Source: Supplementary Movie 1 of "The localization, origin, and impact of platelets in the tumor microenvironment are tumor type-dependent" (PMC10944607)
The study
The authors compare two mouse tumors, AT-3 mammary tumors and B16F1 melanoma. They ask where platelets are found in each and what severe platelet loss does to the tumors.

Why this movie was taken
It is part of the basic description of platelets in living tumors. A wild-type mouse had AT-3 cells injected under the dorsal skin, which grew 5 to 7 days before a dorsal skinfold chamber was implanted for intravital fluorescence microscopy. FITC-dextran (2000 kDa, green), injected intravenously, labels blood plasma and so outlines the vessel lumen. An injected fluorescent antibody to GPIX (red) labels platelets. Single panel, 61 frames; the printed clock runs from 00:00 to 09:49, apparently min:s, so about 10 s per frame. Scale bar 20 µm. A white arrow is drawn in the first frame; the movie legend does not explain it.

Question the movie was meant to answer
Are platelets present in the tumor vessels, and how do they behave there over several minutes?

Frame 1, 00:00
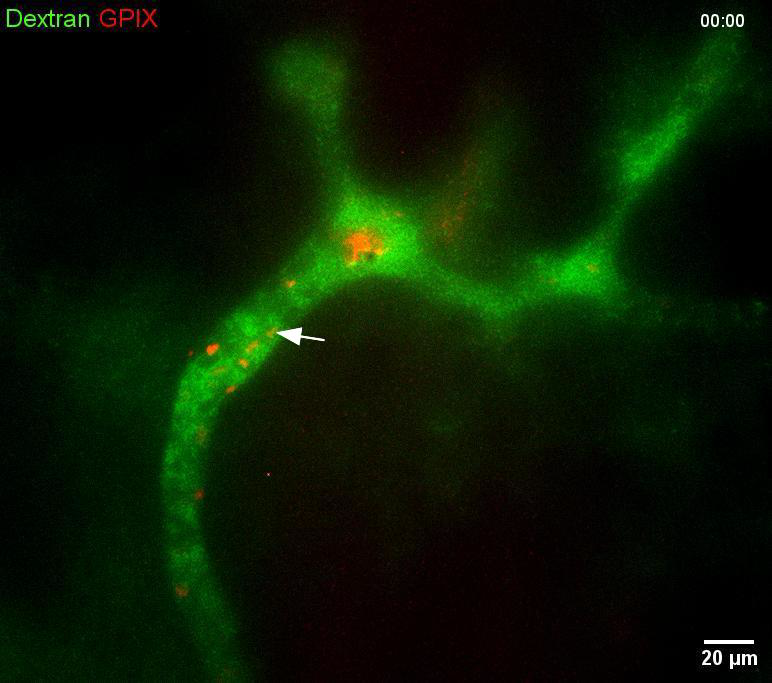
The system is the microcirculation of a living AT-3 mammary tumor: endothelial tubes carrying plasma, blood cells and platelets between tumor cells that are themselves unlabelled. Dextran of 2000 kDa is large enough to stay mostly in plasma, so it marks the perfused lumen. GPIX belongs to the GPIb-IX-V complex, the platelet receptor for von Willebrand factor, so the antibody marks platelets whether resting or activated. In healthy vessels platelets mostly pass by without sticking; tumor vessels, with irregular calibre, sluggish flow and abnormal endothelium, may hold them. The movie asks whether platelets here pass, pause or stay.

The vessel is irregular, as is common in tumors: a curved segment roughly 15–25 µm wide opens into a swollen branch point, then narrows toward a second junction. Small GPIX-positive bodies, probably single platelets or tiny clusters, dot the curved segment, several near its edges, including the one at the arrow. At the branch point a GPIX-rich mass about 15 µm across looks like a platelet aggregate, yet dextran still surrounds it, so the lumen does not look fully blocked. Dark patches in the plasma are probably blood cells excluding dextran. A single frame cannot separate adherent from flowing platelets, and the faint haze outside could be leaked dextran or out-of-focus vessels.

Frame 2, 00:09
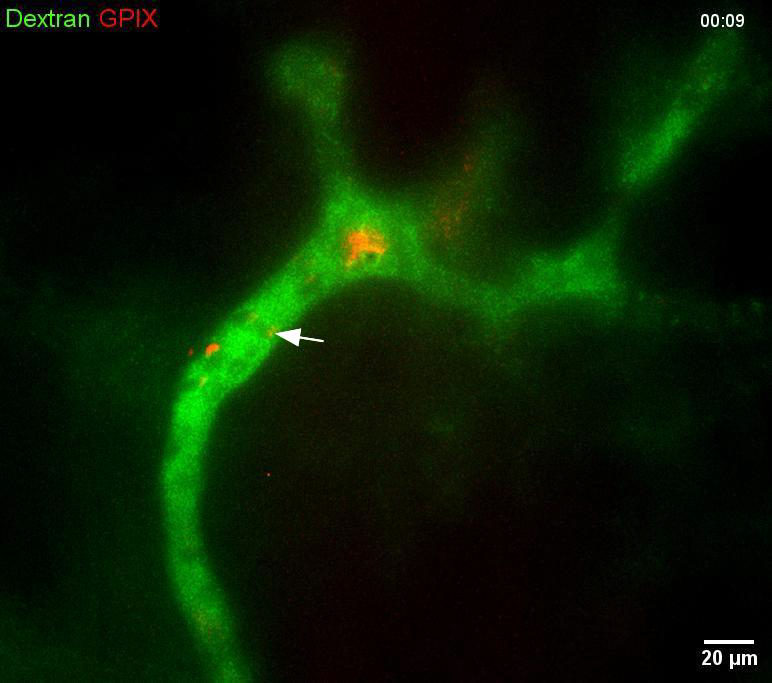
Two platelet populations separate within about ten seconds: some are held in place while others are moving on. The branch-point aggregate keeps its position and nearly its outline, so it is probably anchored rather than drifting. The bright body at the outer wall of the curved segment, its tiny neighbour and the weaker one at the arrow also stay put. Most other platelets in that segment, including the row along its inner side, have gone from their former places, and a few appear elsewhere. Flow probably exchanged them, although brief adhesion and release is possible; at this sampling rate, individuals and flow direction cannot be followed.

Plasma in the curved segment is now brighter and less mottled, suggesting that fewer blood cells are displacing dextran there. That fits uneven, still-moving blood. The narrow link above the second junction has dimmed, perhaps from a passing blood cell, reduced filling or a focus shift.

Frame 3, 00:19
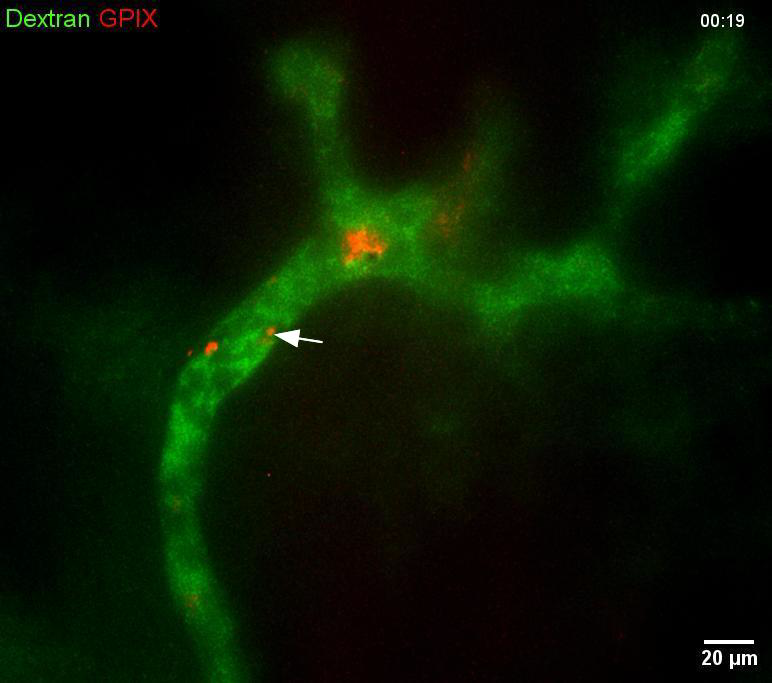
The same few platelets are still held while blood cells and other platelets keep being exchanged around them. The branch-point aggregate, the bright body at the outer wall with its tiny neighbour, and the platelet at the arrow have now kept their places through three frames, about 20 s, which strengthens the case for adhesion. Fainter GPIX signal in the blurred side branch beside the aggregate also persists, so platelets may be held there too. Other platelets in the curved segment have disappeared, and new faint ones appear farther along the vessel and at its edge.

Dextran in the curved segment is dimmer and again broken by dark patches, probably blood cells displacing plasma. The plasma-rich state at 00:09 was therefore brief, consistent with fluctuating hematocrit in moving blood. The aggregate and arrowed platelet stand out more, but with less dextran overlapping them this need not mean platelet recruitment; the aggregate has not clearly grown.

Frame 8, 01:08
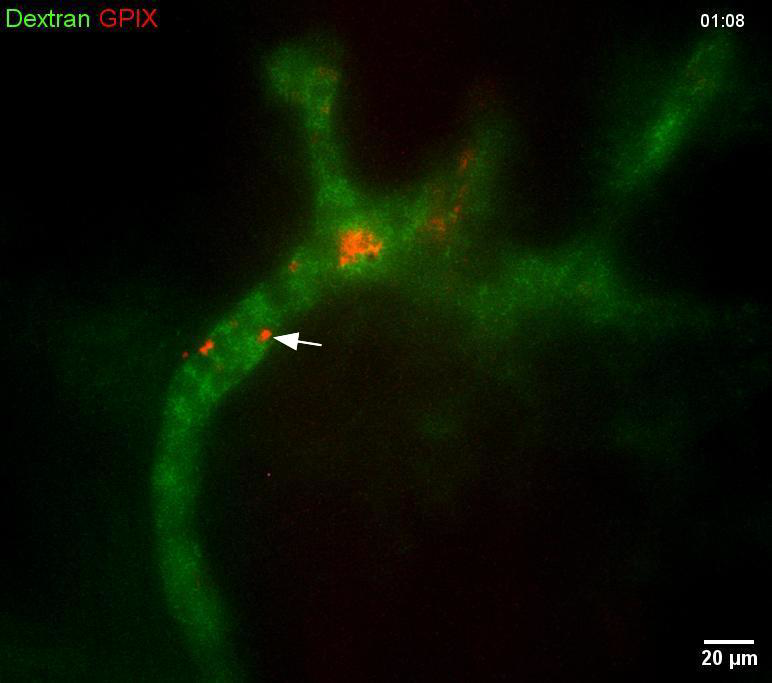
Over these 49 s the vessel keeps its few platelets in place without clearly recruiting more. The branch-point aggregate, the outer-wall body with its tiny neighbour and the arrowed platelet have now held their places for over a minute, shifting only slightly along with the vessel itself. That favours firm adhesion, whether to endothelium, exposed matrix or other platelets. The aggregate's edge varies without steady growth. The arrowed platelet looks larger and brighter now, but its signal has fluctuated, so a second platelet joining it is only possible.

Other platelets in the curved segment are seen for a single frame, including two near the walls at 00:58 that are gone by 01:08, so they pass or attach only briefly. The shifting dark patches also suggest that blood still moves past the aggregate. GPIX-positive bodies in the side branch look sharper while plasma at the second junction looks fainter; a focus change could explain both, so neither establishes recruitment or lost perfusion.

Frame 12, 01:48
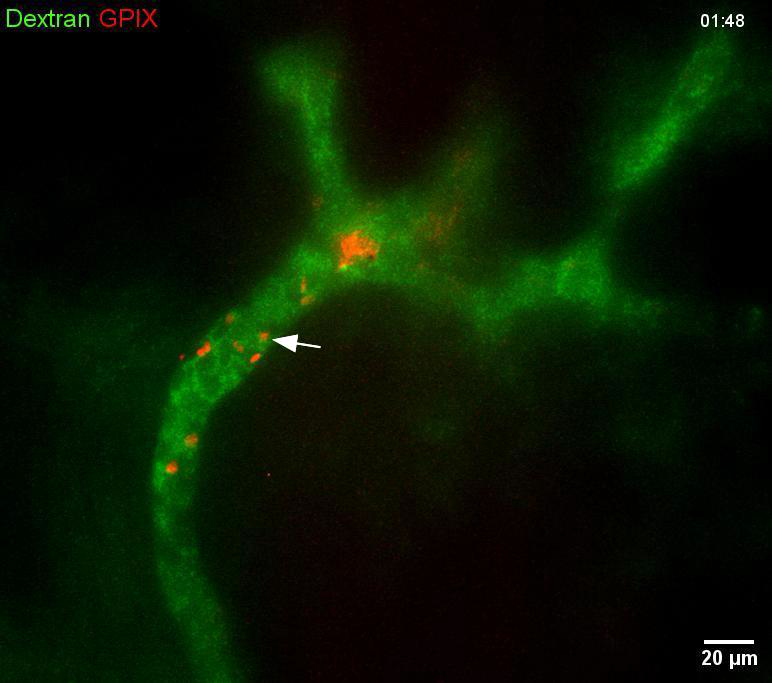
The tumor vessel is carrying more visible platelets through its curved segment, but its stable adherent set has not clearly grown. By 01:38 and again at 01:48, several GPIX-positive bodies lie along that segment and beside the aggregate, mostly in different places in the two frames. This suggests a platelet-rich stretch of blood rather than firm new adhesion. Their compact outlines, and the plasma threading between cell-sized dark patches, suggest slow flow or brief pauses, though identities cannot be followed across 10 s gaps.

The branch-point aggregate and the outer-wall pair hold position with little change in size, so nearby platelets are not visibly building the aggregate. The arrowed platelet faded at 01:18 and then recovered in place, so its brightening at 01:08 was probably fluctuation, not a second platelet joining.

Platelets also appear briefly at the second junction, where plasma signal has recovered, arguing against lasting loss of perfusion. The side-branch GPIX signal blurred again at once, favouring a focus change.

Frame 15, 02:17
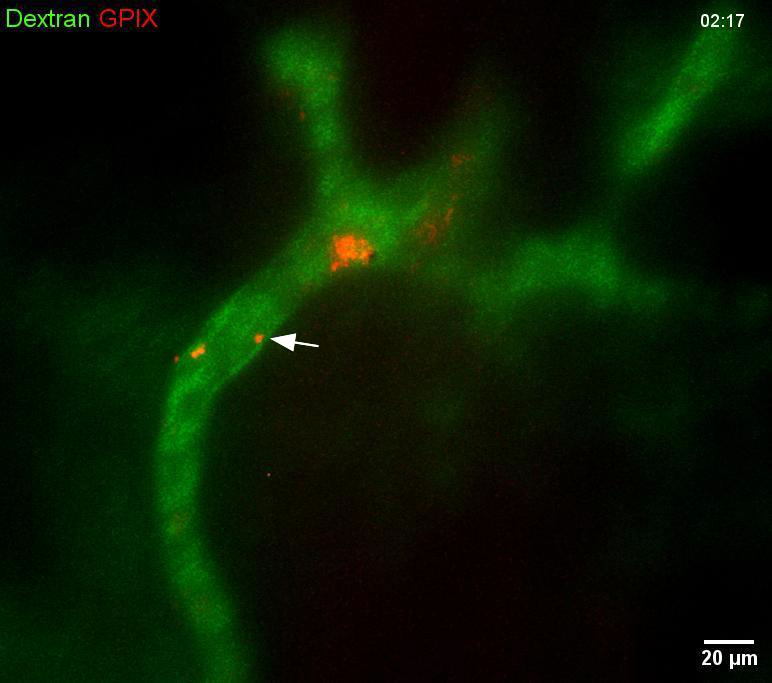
The platelet-rich stretch of blood has cleared, and almost none of its platelets stayed behind. By 01:57 most of the GPIX-positive bodies in the curved segment are gone, apart from a few such as a stretched one along the inner wall. By 02:17 only the outer-wall pair and the arrowed platelet stand out there, at their original sites. This supports the view that those platelets were in transit and that adhesion is confined to a few spots.

The held platelets all smear in the same direction at 02:07 and return sharp in place, so the tissue moved while GPIX was being recorded; nothing detached. The aggregate has not grown. A dark round spot seen beside it is probably an optical blemish, not a trapped cell, because it stays fixed while the aggregate drifts away from it with the tissue.

Plasma in the curved segment now forms smooth streaks. Its outline is also displaced by about 4 µm, so tissue motion during the dextran exposure could smooth it; faster flow or fewer blood cells are possible but not shown.

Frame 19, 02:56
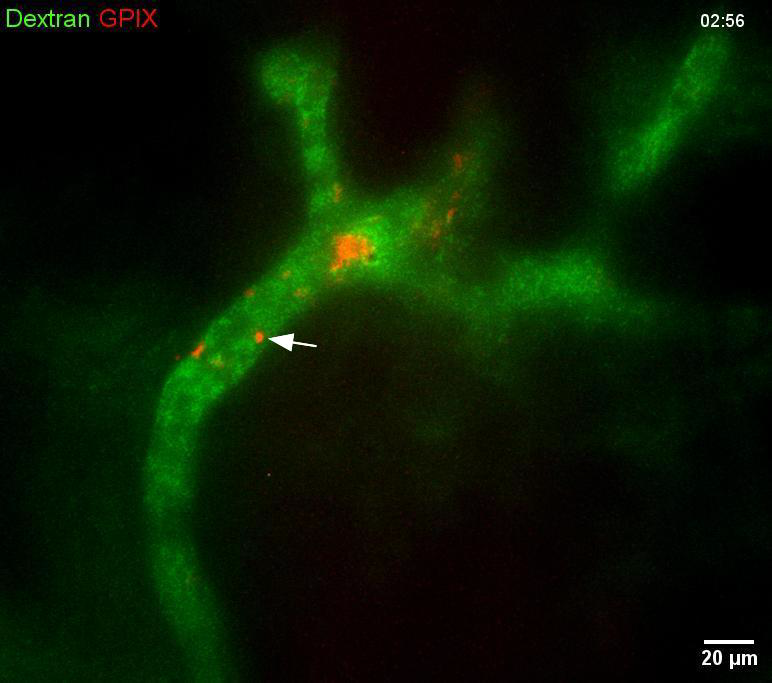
This tumor vessel receives platelets in pulses, while the same few remain held. Platelets reappear in the curved segment at 02:37, thin out at 02:47 and are numerous again at 02:56, mostly in new places. A GPIX streak beside the aggregate at 02:37 only may be a platelet moving during the exposure. Platelets also appear close to the arrowed one, but none has clearly joined it.

Plasma was smooth and streaked from 02:17 to 02:47, but at 02:56 it is again broken by small dark patches in the curved segment, the upper branch and the separate vessel beyond the second junction. More blood cells or slower flow could do this. However, the plasma outline, displaced by about 4 µm in the smooth frames, has also returned to its usual place, so an end to tissue motion during the dextran exposure explains the change at least as well. The sharp arrowed platelet does not rule this out, because the two signals move independently, as if recorded one after the other.

The outer-wall pair, arrowed platelet and aggregate remain held without clear growth, so close passage is not visibly recruiting platelets.

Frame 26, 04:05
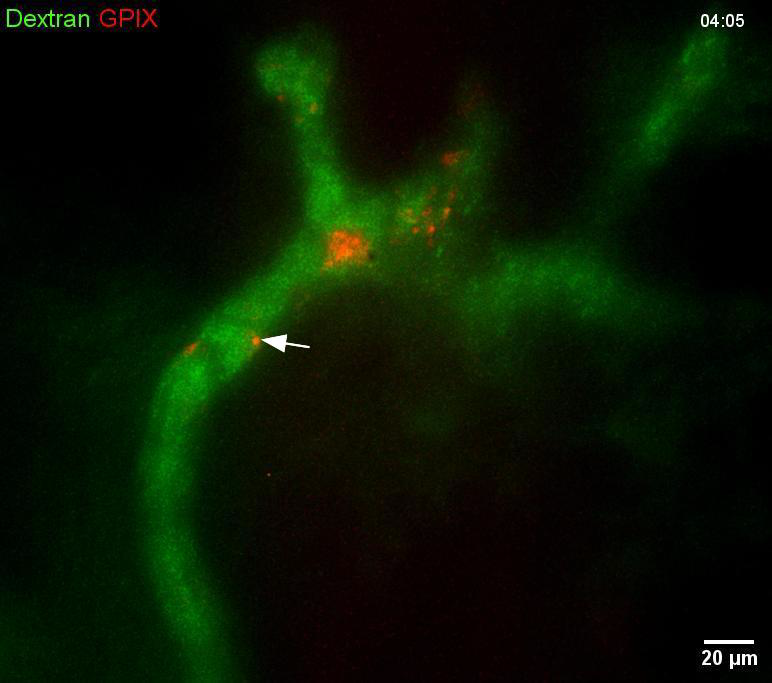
The vessel keeps its main adherent platelets through another minute of changing blood, and even a near-contact adds nothing lasting. Around 03:55 several GPIX-positive bodies lie right beside the arrowed platelet; ten seconds later only the arrowed one stands out there. Either they never bound, or their bonds were too brief to hold against flow.

All the held platelets and the aggregate blur and shift together by roughly 6 µm or more at 03:16, while the plasma outline stays put, and then return to their places. Tissue motion during the GPIX exposure explains the arrowed platelet's near-disappearance better than detachment. The outer-wall body persists, but its tiny neighbour is no longer distinct after 03:06; it may have left or simply be out of focus.

The aggregate has not clearly grown. In the side branch, separate GPIX-positive bodies now look sharper and more numerous, but plasma signal elsewhere has dimmed, so a focal shift may be revealing platelets already there. Indeed, an elongated one keeps a constant spacing from the arrowed platelet, so it is probably held too.

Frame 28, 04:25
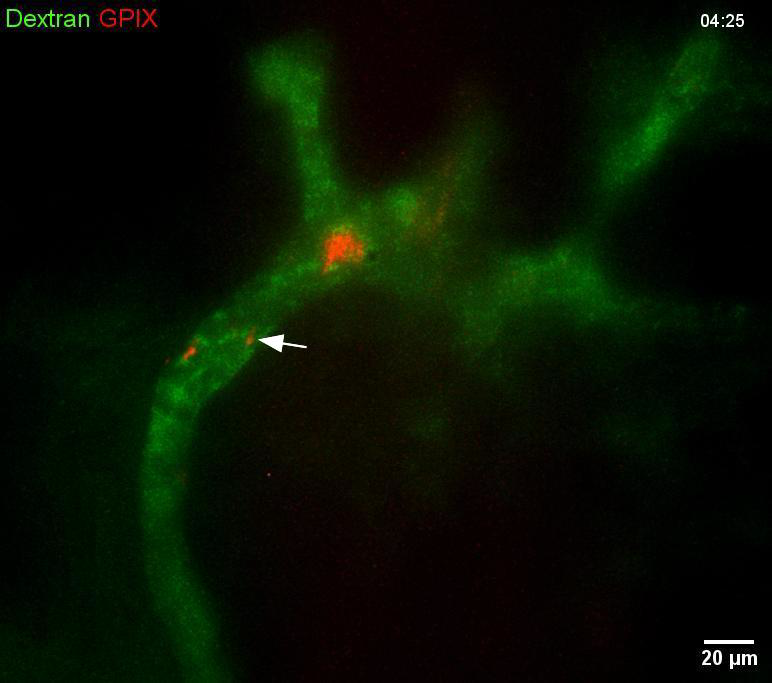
The tumor vessel still holds the same platelets after more than four minutes, and the outer-wall pair is now complete again. The tiny neighbour reappears at its old site at 04:15 and stays through 04:25, so its earlier absence was probably loss of focus, not detachment. As the curved segment sharpens, the separate platelets in the side branch blur into a streak, which fits two vessels at different depths and weakens any case for recruitment in that branch.

Plasma in the curved segment again threads between cell-sized dark patches that are rearranged by 04:25. Blood cells are therefore still being exchanged, perhaps slowly, though better focus also helps reveal them. Extra platelets along the outer wall and just below the aggregate at 04:15 are mostly gone ten seconds later, so their contact, if any, was brief.

The arrowed platelet is dimmer and more elongated at 04:25; distortion by flow, a passing neighbour or focus could explain this. The aggregate persists without clear growth.

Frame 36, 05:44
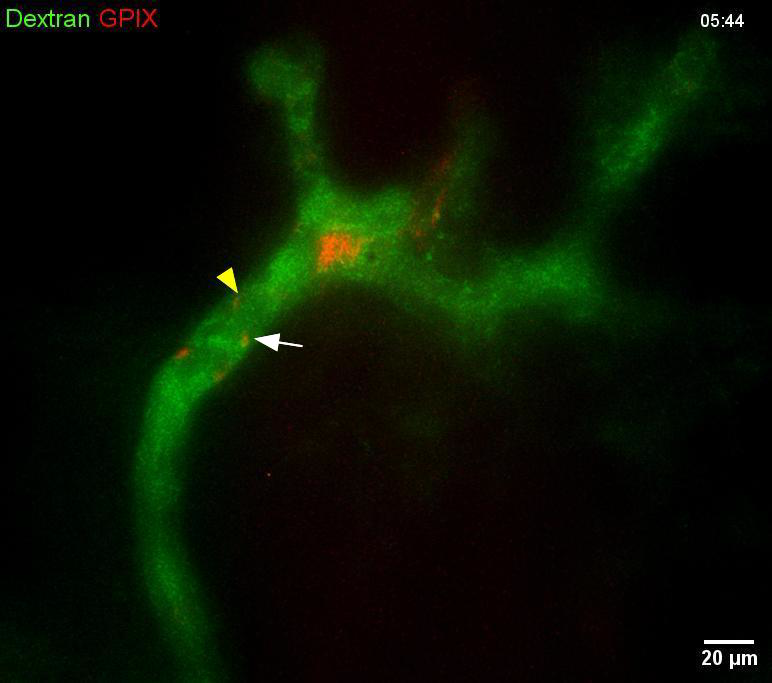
The vessel appears to capture a new platelet, the first clear candidate for fresh adhesion in this movie. The outer-wall site, roughly opposite the arrowed platelet, is empty at 04:35. A small GPIX-positive body is there at 04:45, marked by an added arrowhead, and it remains through 05:44. About a minute at one spot is far longer than the single-frame stays of its neighbours, so it probably bound to the wall. GPIb-IX-V catching von Willebrand factor on the endothelium is one plausible route, but the binding partner is not shown.

Other platelets still fail to stay: those crowding the curved segment at 04:35 are gone or rearranged by 04:54. Plasma there becomes brighter and smoother, suggesting fewer blood cells or faster flow. The older platelets and the aggregate persist without clear growth. At 05:44 the new and old platelets fade together, pointing to focus or tissue motion rather than release. Tiny dextran-bright spots near the side branch could be tracer taken up by cells.

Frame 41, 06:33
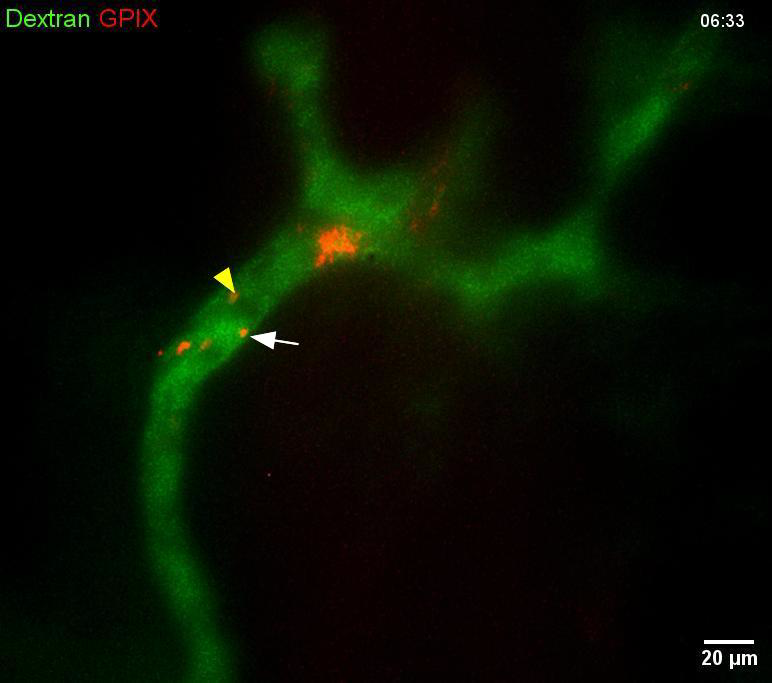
The vessel keeps its newly captured platelet, so the attachment seen at 04:45 now looks like stable adhesion. That platelet has stayed at the outer-wall site for almost 110 s, apart from changes in brightness. By 05:53 the arrowed platelet and the outer-wall pair sharpen in place, supporting focus or tissue motion as the cause of the fading at 05:44. The capture remains modest: no second platelet has visibly joined it, although platelet adhesion and activation can recruit others in injured vessels.

Most visiting platelets still move on. Several appear farther along the curved segment at 06:03 and are gone or rearranged by 06:13, while others appear briefly near the inner wall. One lies between the outer-wall pair and the arrowed platelet at 06:33, too recently to call adherent.

The aggregate's ragged edge sharpens and changes without sustained growth. Plasma looks smoother at 06:33, but its outline is shifted by about 8 µm while the platelets stay put. Tissue motion during the dextran exposure could therefore cause the smoothing and hide the dextran-bright spots near the side branch, so their loss says nothing about uptake.

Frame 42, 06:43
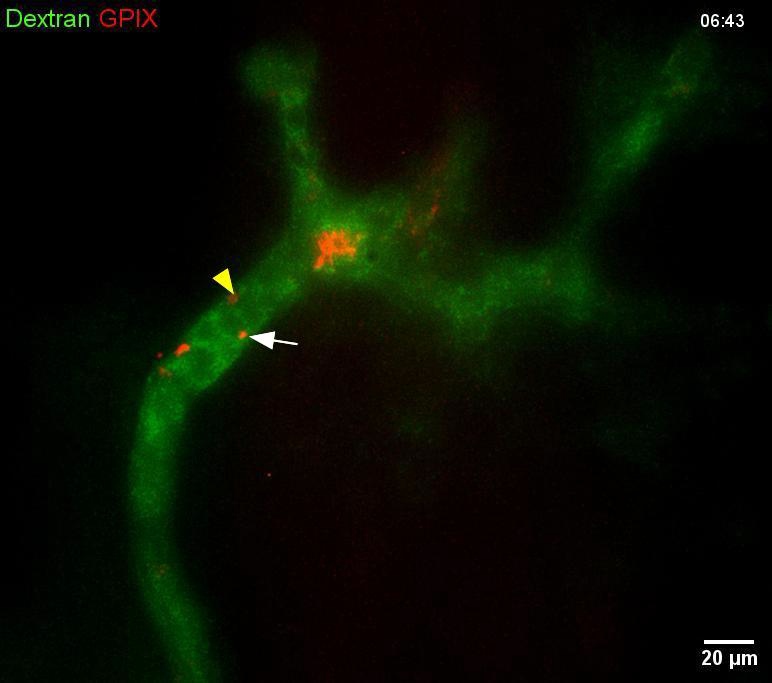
The tumor vessel keeps its captured platelet, now held for about two minutes, while visitors continue to come and go. The platelet seen between the outer-wall pair and the arrowed one at 06:33 has gone, so it was only a visitor. Another body has appeared just beyond the pair; whether it is the same platelet is unknown.

Plasma in the curved segment again threads between dark, cell-sized patches, and a similar row lines the narrow upper branch. This need not be a new influx of blood cells: similar patches were present at 06:23, and the smooth look at 06:33 came with a plasma outline displaced by about 8 µm, which has now returned while the held platelets barely moved. Tissue motion during that one dextran exposure therefore explains the change better than vessel remodelling or altered flow. The dextran-bright spots near the side branch also return, so they had only been blurred.

The captured platelet is dimmer. The aggregate looks lacier without growing, suggesting loosely packed platelets, but better focus could reveal this too.

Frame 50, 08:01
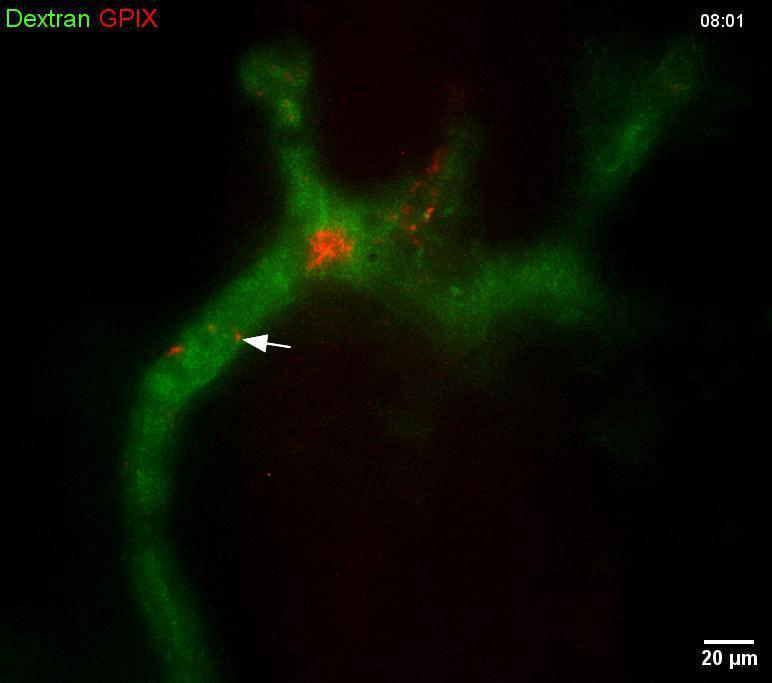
The vessel appears to lose the platelet it captured at 04:45, so my reading of that attachment as stable was too strong. It held the outer wall for more than two and a half minutes. By 07:32 it had moved roughly 8 µm along the wall, away from the branch point, relative to the arrowed platelet, mostly in the last ten seconds. At 07:41 it is not seen at either place, although the arrowed platelet, dimmer, is still at its site. At 07:51 all the held platelets and the aggregate shift together by about 9 µm while the plasma outline stays put, so tissue motion displaced the arrowed platelet without detaching it. A faint body then lies close to where the captured platelet had slid, allowing for that shift; it could be the same platelet or a newcomer.

By 08:01 the older platelets are back and the capture site is empty, which favours release. Platelets tethered by GPIb to von Willebrand factor can translocate without firm adhesion (PMC4284388), which could explain a slide followed by loss. The body now between the two older platelets could be it or a newcomer.

A visitor touching the outer-wall body at 06:52 also left. The aggregate keeps its site without sustained growth. The side-branch platelets look sharper and more numerous, as in earlier focus changes.

